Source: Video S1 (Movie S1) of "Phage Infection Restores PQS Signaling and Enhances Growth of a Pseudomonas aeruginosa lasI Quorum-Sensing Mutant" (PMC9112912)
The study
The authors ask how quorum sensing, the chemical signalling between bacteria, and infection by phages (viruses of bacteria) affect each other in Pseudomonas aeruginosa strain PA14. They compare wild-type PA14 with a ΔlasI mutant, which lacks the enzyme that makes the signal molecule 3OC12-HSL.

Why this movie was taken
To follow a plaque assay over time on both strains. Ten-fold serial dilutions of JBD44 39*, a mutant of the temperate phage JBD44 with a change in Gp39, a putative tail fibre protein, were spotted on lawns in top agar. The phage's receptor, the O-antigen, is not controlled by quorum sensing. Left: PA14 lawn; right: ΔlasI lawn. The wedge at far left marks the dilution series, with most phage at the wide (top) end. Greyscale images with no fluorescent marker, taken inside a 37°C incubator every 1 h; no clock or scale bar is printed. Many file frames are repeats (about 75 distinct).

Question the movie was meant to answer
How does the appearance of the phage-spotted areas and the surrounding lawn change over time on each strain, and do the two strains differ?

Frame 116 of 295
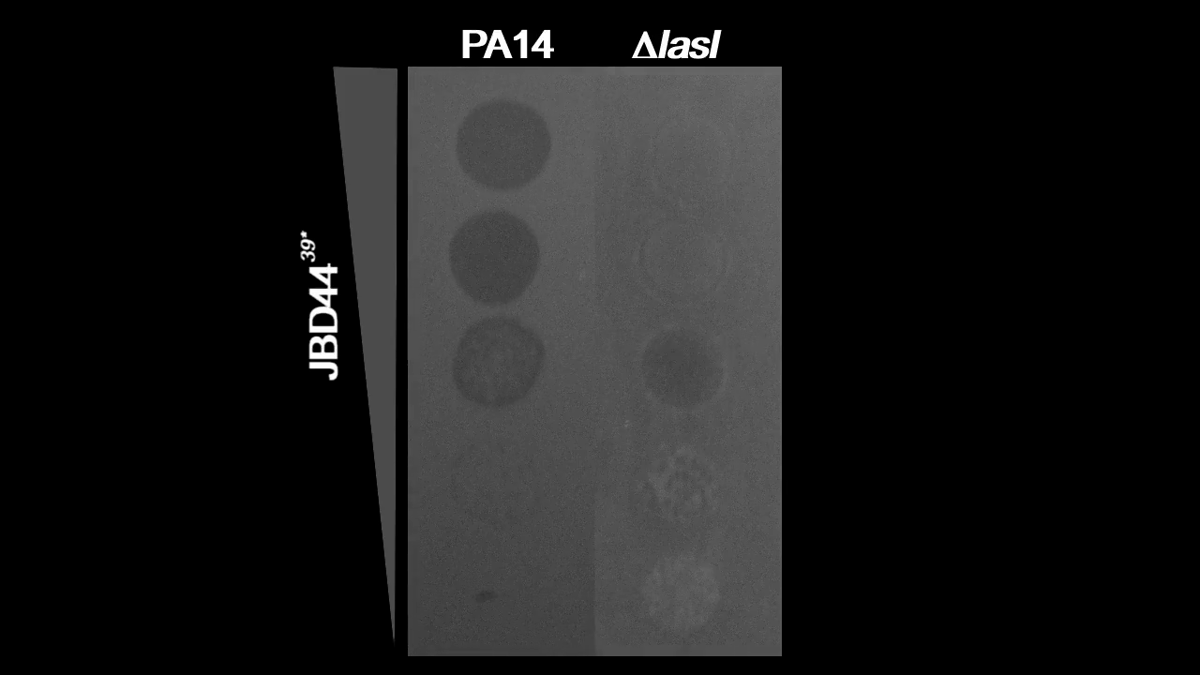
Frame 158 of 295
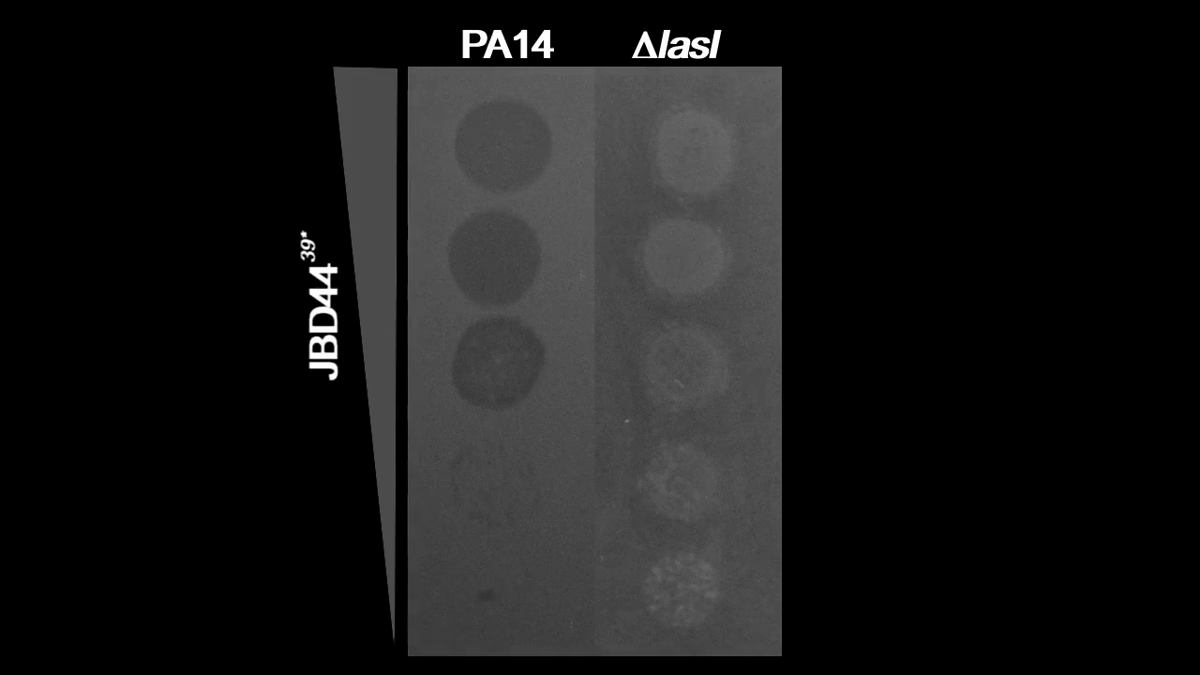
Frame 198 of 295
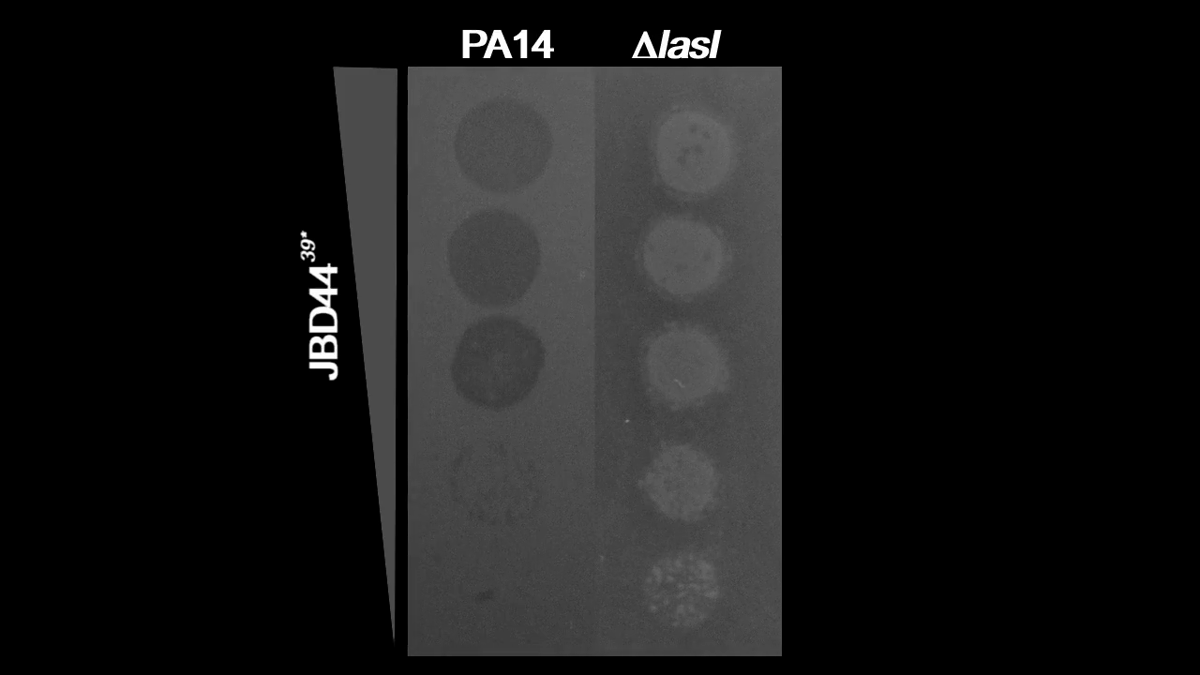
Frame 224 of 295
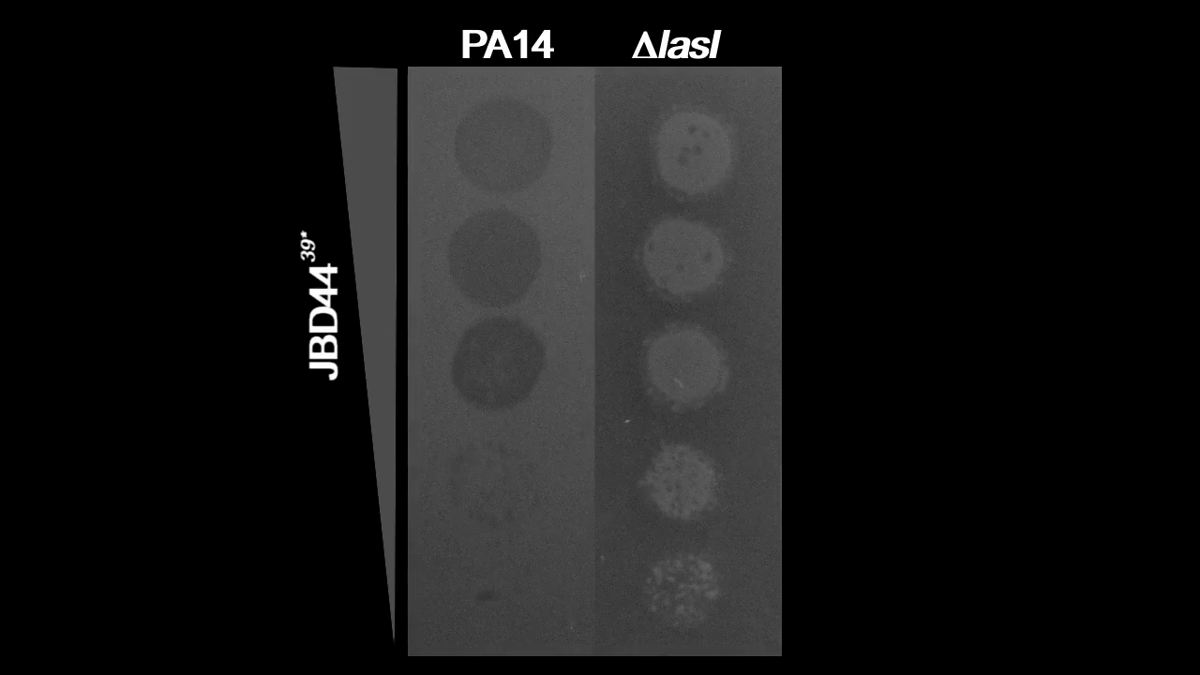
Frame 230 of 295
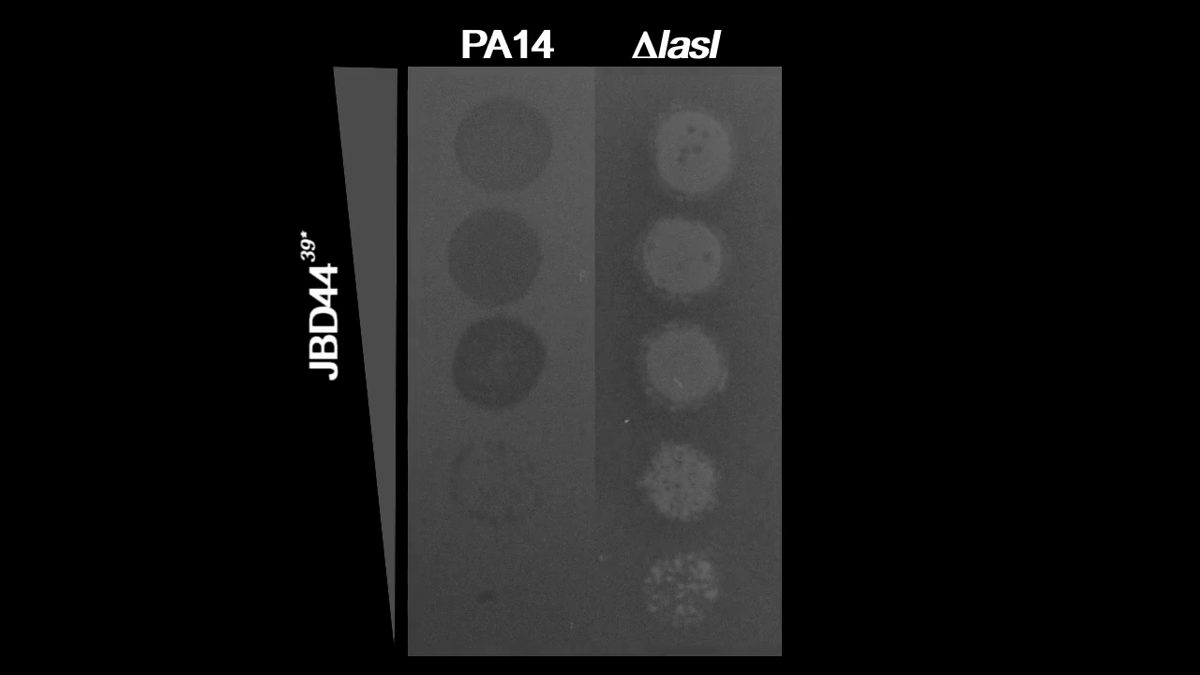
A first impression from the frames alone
Phage exposure reverses from clearing to a dense, persistent population that outlasts the uninfected quorum-sensing mutant lawn. Seen: cleared ΔlasI spots refill, the top two by about frame 116-124 and the third later. They then exceed their own lawn and stay brighter to the end, while PA14 spots never exceed their lawn. Established: temperate phage can yield immune lysogens, and resistant mutants can also survive. Neither immunity nor resistance to phage alone predicts doing better than cells that met no phage. Inference: infection, lysogeny or selection may have relieved a ΔlasI-specific defect, for example by restoring PQS or rhl signalling or by preventing autolysis. Part of the contrast comes from lawn dimming, so growth and survival both need testing.

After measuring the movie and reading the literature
Phage spots outgrow the quorum-sensing mutant lawn
On one lawn of bacteria that cannot make a key chemical signal, all five virus-spotted areas end up brighter than the fading lawn around them, three of them after first clearing completely, which is the result this paper was written to report.

What the movie cannot test comes first: it has no viable counts, no genetics and no phage-free spot. Its evidence is brightness on one plate per strain. Everything about cause below is the paper's.

Pseudomonas aeruginosa lacking LasI cannot make the signal 3OC12-HSL. The first reader saw phage-spotted areas of a ΔlasI lawn become brighter than lawn that met no phage. This is real: 5 of 5 ΔlasI spots end brighter than their lawn (+6 to +18 grey levels), 0 of 5 PA14 spots do, and nine sham discs stay within one level of zero. Area-wide clearing before the reversal holds for 3 of 5 spots, which pass their lawn at about 20, 21 and 25 h. The fourth cleared only in plaques and the fifth hardly at all.

Two processes make the contrast. Spots refill: spot 3 rises from 71 to 88 while its lawn falls from 89 to 74. Afterwards spots and lawn both dim, the lawn more, so much of the late contrast is lawn loss. PA14 spots also recover in part but never pass their lawn, and pits open late inside the brightest ΔlasI spots.

The paper supplies the missing tests. Uninfected ΔlasI lawn holds about 1x10^9 CFU/cm2, infected areas about 6.6x10^9, and colonies rise about 70 µm. Added 3OC12-HSL removes the overgrowth. Survivors are lysogens. Infection raises lasR, rhlI and pqsH and restores PQS; extra pqsH or loss of pqsA abolishes overgrowth. So the reader's inference is supported, and it is the paper's title; Fig. 2A is cut from this movie.

The chain is incomplete. pqsA complementation failed, ΔlasIΔpqsH still overgrows, and the role of RecA is unknown. Lysogeny alone is not enough: ΔlasIΔrecA and ΔlasIΔpqsA lysogenize without overgrowing, and a stable lysogen autolyses. There is no enhancement in liquid.

One side detail is not described in the text. In 1 of 5 spots, the most dilute, the lawn between five plaques brightens from about 13 h while plaques are dark. Its edge is as sharp as that of the spotted drop, which favours a drop effect over a spreading signal. The authors do propose help to neighbours through C4-HSL. Phage-free lysate and buffer spots would decide.

Verdict: observation confirmed, interpretation supported, already in the source paper; low discovery interest.

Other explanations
1. Exposure or lawn dimming only. For: late contrast is mainly lawn dimming, and spots dim too. Against: 3 of 5 spots rise while their lawn falls, shams ~0, CFU and height. <3% as sole cause.

2. Pigment, not cells. For: spots turn green in Fig. 2A. Against: CFU and height. <3%.

3. Resistant or suppressor mutants. For: not sequenced for suppressors, as far as the text says. Against: confluent synchronous refilling, immune phage-producing isolates; virulent DMS3vir leaves only scattered resistant colonies; a restreaked lysogen is autolytic again, as expected for a non-heritable state. ~5%.

4. Lysogen immunity plus lawn death, no signalling. For: the lawn does die back. Against: ΔrecA and ΔpqsA lysogens do not overgrow, the stable lysogen autolyses. ~7%.

5. Signal or buffer carried in the spotted drop. For: the spot 5 disc has the drop's sharp edge; no phage-free lysate or SM-buffer spot is shown. Against, for spots 1-3: RecA dependence, other temperate phages, DMSO has no effect, and spots 2-3 end as bright as spot 1 despite dilution. ~5% for the main effect; leading rival for the spot 5 disc.

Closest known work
Nearest, opened: PMC9112912, the source paper. Same strains, phage, movie and conclusion, with counts and mechanism. Nothing in the submitted finding is left as new; only the early whole-disc brightening in 1 spot is not described there.

PMC10250642 (passages opened): HHQ build-up in PAO1 pqsL mutants causes Pf4-dependent colony autolysis. Same HHQ-autolysis idea; no added phage or lasI rescue in the passages read.

PMC12032407 (passages opened): confirms autolysis in PA14 ΔlasI and ΔlasR biofilms; no phage rescue in the passages read.

PMC5583629 (passages opened): temperate phages D3112 and JBD30 select against PA14 lasR rhlR in competition; the opposite direction.

PMC3364869 (not opened, listing): alkyl quinolones and lasR colony morphology.

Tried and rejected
Exposure flicker as cause: rejected by within-image subtraction and 9 sham discs. Normalising ΔlasI to the PA14 lawn: rejected, steps unrelated (r = -0.27). Bright patches in spot 5 as refilled plaques: not supported, 5 sites only. A signal spreading outward from spot 5 plaques: disfavoured by the sharp edge. Background figure of ~75 distinct frames: I find 50 at every threshold tried. Late pits as original plaques: not testable in confluent spots; in spots 1-2 they open after frame ~134-158, cause unknown.

